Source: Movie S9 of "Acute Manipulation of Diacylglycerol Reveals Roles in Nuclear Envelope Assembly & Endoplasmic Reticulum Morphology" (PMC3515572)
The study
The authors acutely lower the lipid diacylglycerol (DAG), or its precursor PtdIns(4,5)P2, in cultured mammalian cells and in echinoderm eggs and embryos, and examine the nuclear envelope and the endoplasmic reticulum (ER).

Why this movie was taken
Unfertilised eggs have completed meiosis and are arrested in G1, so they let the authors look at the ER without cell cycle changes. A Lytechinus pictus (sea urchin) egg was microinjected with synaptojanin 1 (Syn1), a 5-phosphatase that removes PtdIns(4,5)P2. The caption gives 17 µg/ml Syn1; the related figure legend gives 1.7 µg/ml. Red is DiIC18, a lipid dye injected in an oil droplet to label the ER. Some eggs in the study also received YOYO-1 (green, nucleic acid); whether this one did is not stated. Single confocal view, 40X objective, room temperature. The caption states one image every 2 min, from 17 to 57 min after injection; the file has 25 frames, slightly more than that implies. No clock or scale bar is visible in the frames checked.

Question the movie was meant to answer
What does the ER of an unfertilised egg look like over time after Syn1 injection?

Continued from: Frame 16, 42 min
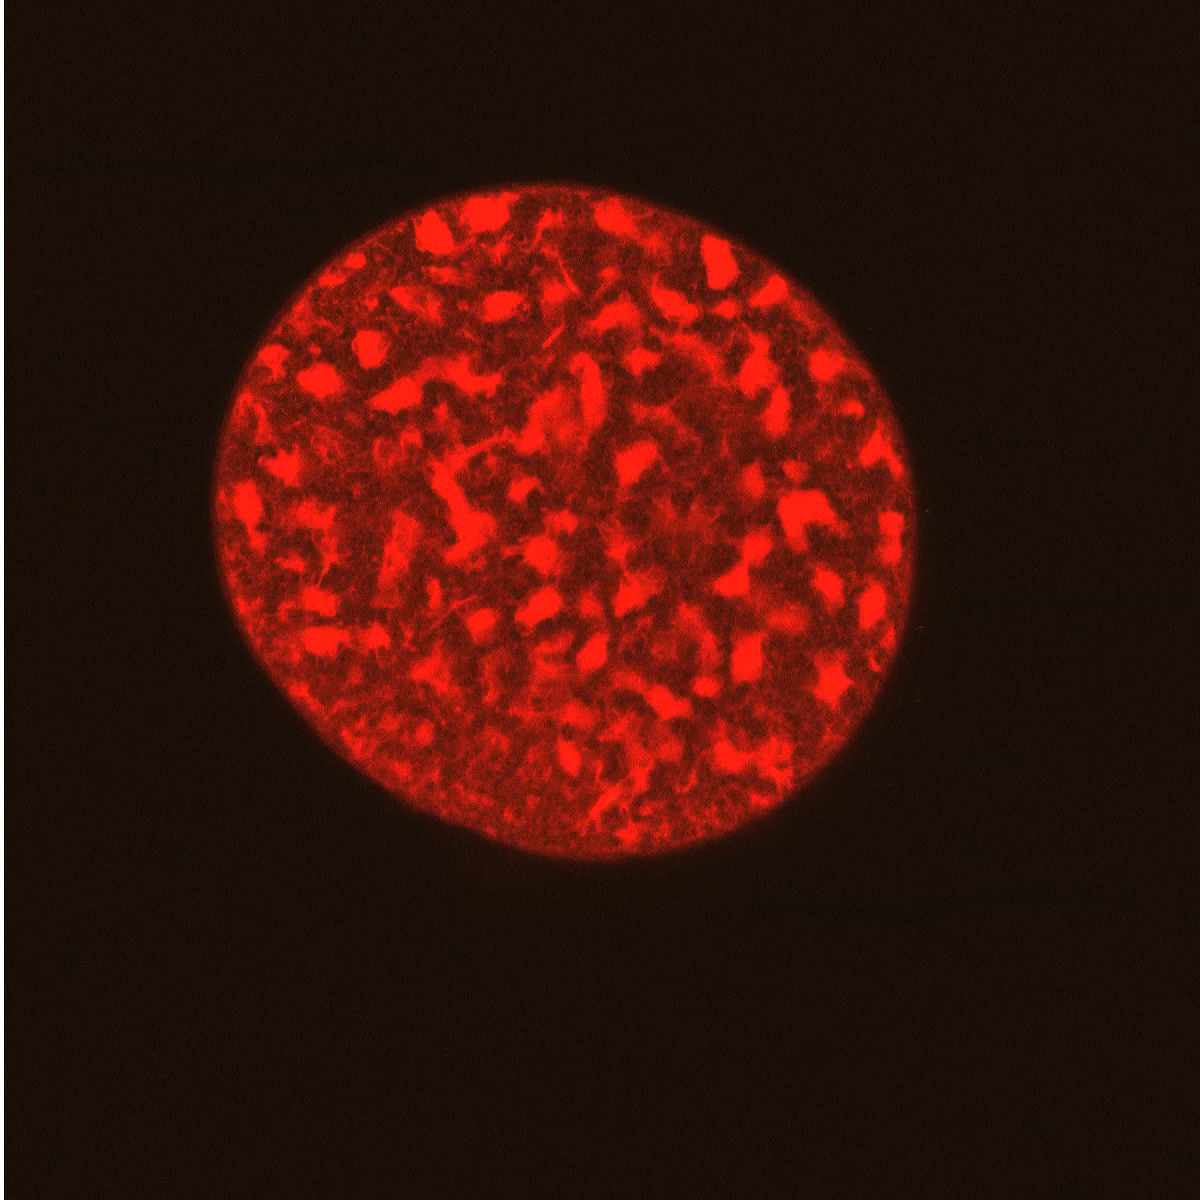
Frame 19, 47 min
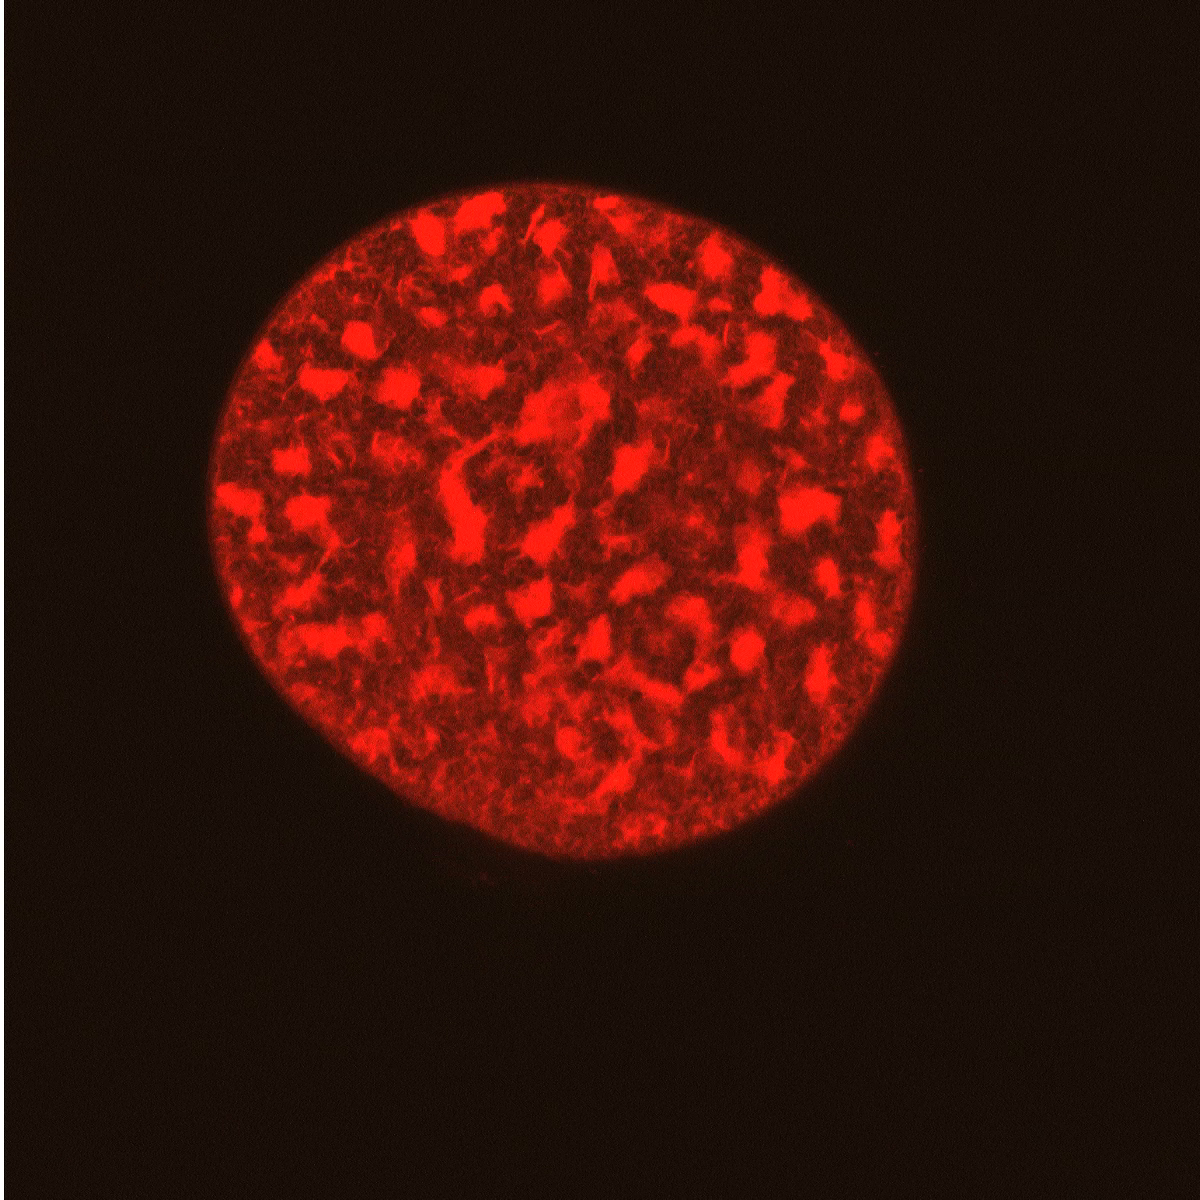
The ER is trading connections between its bodies, and the overall coarse pattern changes little: dense membrane stays near 20% of the section while the number of separate bodies falls slightly. Near the centre, the upright body and the irregular patch beside it lose their boundary and become one broad mass by 47 min, while the strand to the elongated central body persists. The middle of this mass is less dense than its margins. Sheets seen face-on look less bright than sheets seen on edge in DAG-depleted eggs of this species (PMC6824487), so it may be a partly face-on sheet. Membrane can probably redistribute locally through such bridges, though true fusion is still unproven. Nearby, a patch joins a smaller neighbour by 44 min to form an elongated body.

The opposite also happens: the arched mass separates by 44 min, and one end contracts into a compact, blocky body. Thinning of a bridge as membrane drains into the thicker ends could explain this, as could the bridge leaving the plane.

The horseshoe-shaped body fills its notch again, so that notch was transient and not evidence of lasting breakdown. The cortex beside the flattened side still holds a fine mesh. Just inward of it, one compact body becomes curved and looser, while two others join into a band by 47 min. The egg remains intact.

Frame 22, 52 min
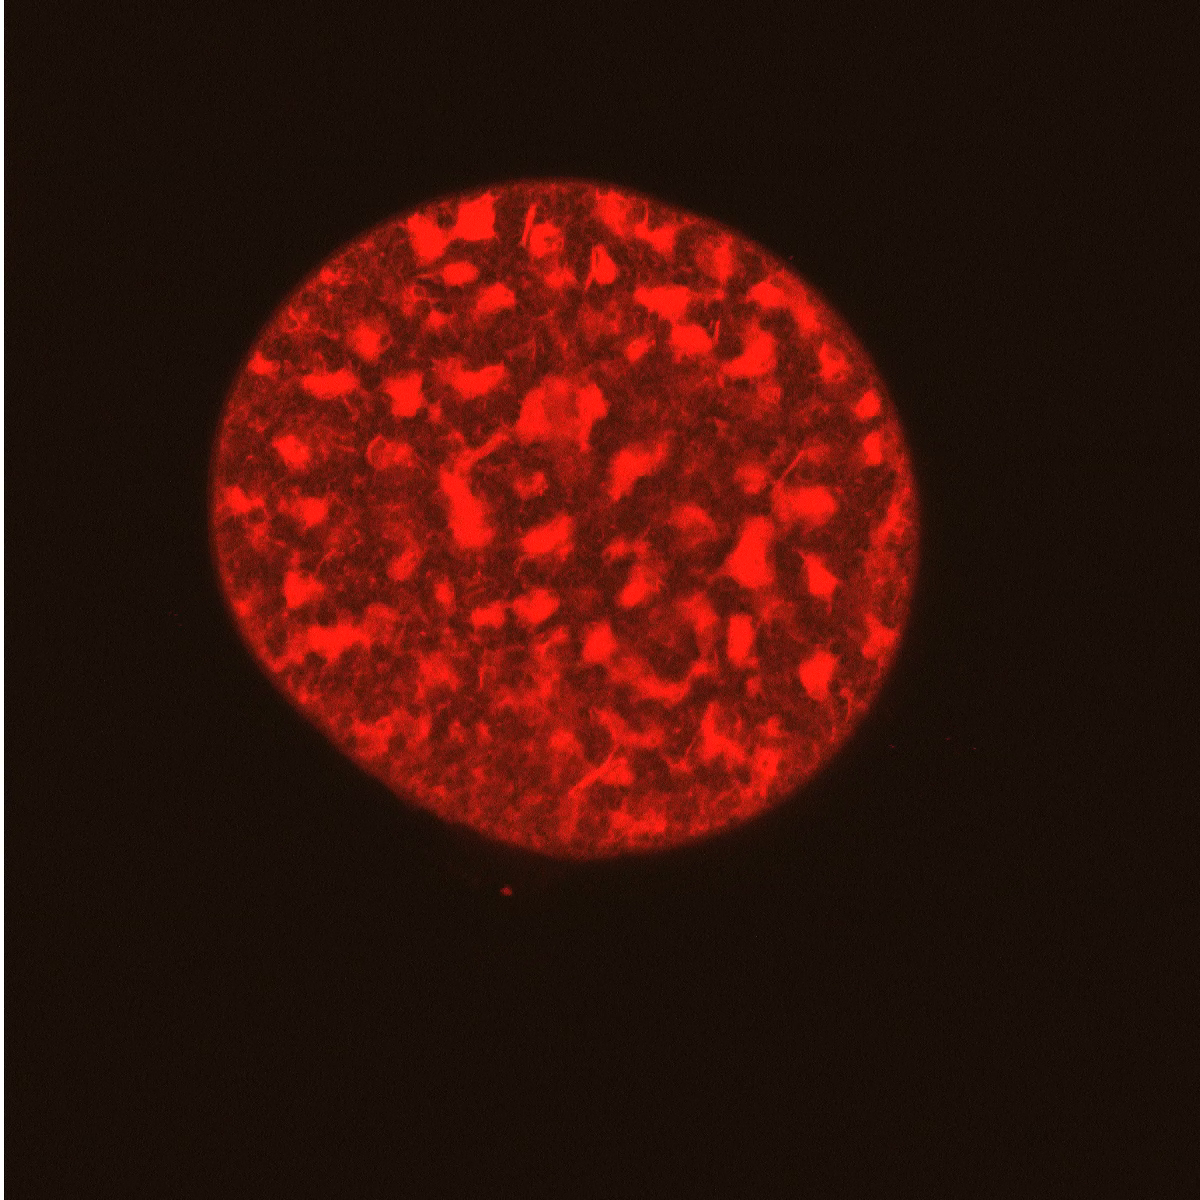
The ER is close to a steady coarse state: most bodies persist, and membrane shifts locally among them. Near the centre, the broad mass keeps its strand to the elongated central body, which becomes shorter and thicker. An elongated neighbour contracts into a compact lump, and a loose patch on the far side fills into a large solid body. A rounded body nearby becomes upright and blocky by 49 min and stays so, again unlike liquid droplets. Two surface patches come into contact by 52 min, while another surface body spreads and loses definition, which could also be movement through the plane.

Thin, straight elements stand beside several bodies, including a parallel pair that persists from 49 min. They are probably sheets seen edge-on, which look like such bright lines in DAG-depleted eggs of this species (PMC6824487), although tubules under tension are possible, so some extended membrane probably survives condensation. Beside the flattened side, the cortex still holds its looser mesh, so the response remains uneven rather than complete. The egg remains intact.

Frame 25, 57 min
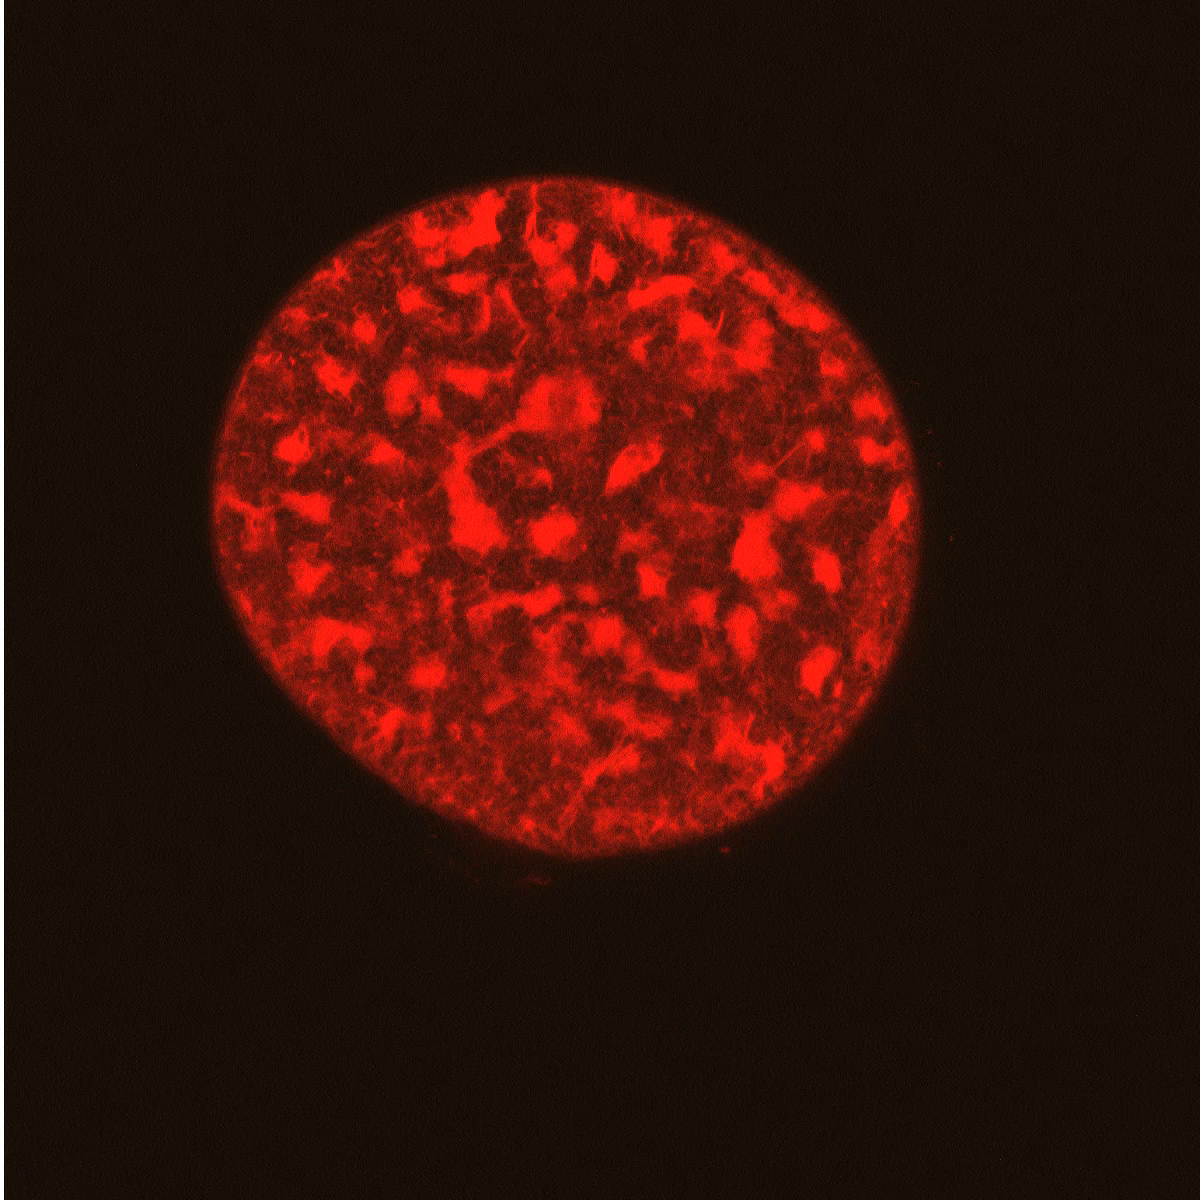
The ER stays coarse but is still dynamic, with its bodies gaining and losing membrane locally. Near the centre, the strand from the broad mass to the elongated central body becomes a thicker, unbroken bridge by 55 min and persists at 57 min. It has lasted in some form since 35 min, so it is probably a stable membrane connection. The lump beside the elongated central body rounds up, while two patches farther toward the flattened side join into a band by 57 min.

Other bodies loosen. The two surface patches that had met form one mass at 54 to 55 min, then one part becomes less dense. Farther inside, a compact body shrinks and thin curved strands occupy its place by 57 min. It may have unfolded into extended membrane, or moved out of the plane. Along one stretch of surface away from the flattened side, a broad, diffuse layer now lies where compact bodies stood at 47 min, which could be partial unfolding or the plane grazing another part of the cortex.

Forty minutes after the first frame, the ER is coarsely clustered but not cleanly fragmented, and the cortex beside the flattened side keeps its finer mesh. In the study's companion movie, an egg given 1,3-DAG before Syn1 keeps a fine network throughout, which supports DAG loss as the cause without measuring it. This egg remains intact.

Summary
The egg's ER is a continuous membrane network, mostly of tubules with few sheets in normal eggs of this species (PMC6824487). Its form depends on keeping curved membranes and junctions. Syn1 removes PtdIns(4,5)P2, and so probably lowers DAG, a lipid of negative curvature that is thought to help membranes bend and fuse.

At 17 min the ER filled the cytoplasm as a dense, patchy meshwork. By 22 min its membrane was gathering into more and thicker patches, and by 27 min into separate compact bodies joined by fine strands. From 27 to 37 min bodies grew and joined locally while the mesh between them lost label. Dense membrane rose from about 6% of the section at 17 min to 16% at 27 min, then levelled off at 19 to 20% from 37 min. After that connections kept changing and separate bodies became fewer: an arched mass separated by 44 min, and a long-lived bridge between two central bodies thickened by 55 min. At 57 min large, irregular bodies remained with strands between them, while the cortex beside the flattened side kept a finer mesh. The egg stayed intact. Times are approximate, because the frame count does not quite fit the stated interval.

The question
After Syn1 injection, the ER changes from a fine, dense meshwork into large, irregular membrane clusters separated by cytoplasm with little label. The frames at 17, 27 and 37 min show the change; those at 47 and 57 min show that it persists without overall recovery, while local connections still change. Bleaching may add to the dimming between clusters, but it would not gather membrane into bodies.

The movie answers clearly what this egg's ER looks like over time. It answers the mechanism only partly, because it has no pre-injection frame or lipid measurement. Other evidence points to DAG loss. In the companion movie, an egg given 1,3-DAG before Syn1 keeps a fine network. In a later study, DAG kinase alone produced similar regions, made of single and stacked sheets in an ER that was still continuous, and 1,3-DAG, which does not signal, prevented or reversed them (PMC6824487). The clusters here are therefore probably sheets, although one plane cannot show this or test continuity.

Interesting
First, the ER beside the flattened side condenses late and incompletely. Syn1 may arrive there slowly, or cortical attachments may hold the mesh in place. The lag is fairly certain, its cause is not. Tagged Syn1 injected at known sites, with a PtdIns(4,5)P2 sensor, would separate these.

Second, many ER bodies stay angular and some become blocky, and straight elements persist beside them. Stacked sheets or pulling by strands could resist rounding. I am confident of the shapes in this plane, not of the structure. Electron microscopy of Syn1 eggs would show the packing. Microtubule or actin drugs alone do not produce sheet regions in these eggs (PMC6824487); adding them after clusters form would test whether pulling maintains the shapes.

Third, bodies join and separate even after the coarse pattern settles, so the ER may keep some fusion and fission, or simply move membrane through surviving bridges, such as the central one present since 35 min. I am moderately sure of the changing contacts, since bodies can move through the plane. Fast z-stacks with photobleaching of a lumenal ER marker would test continuity before and after each event.

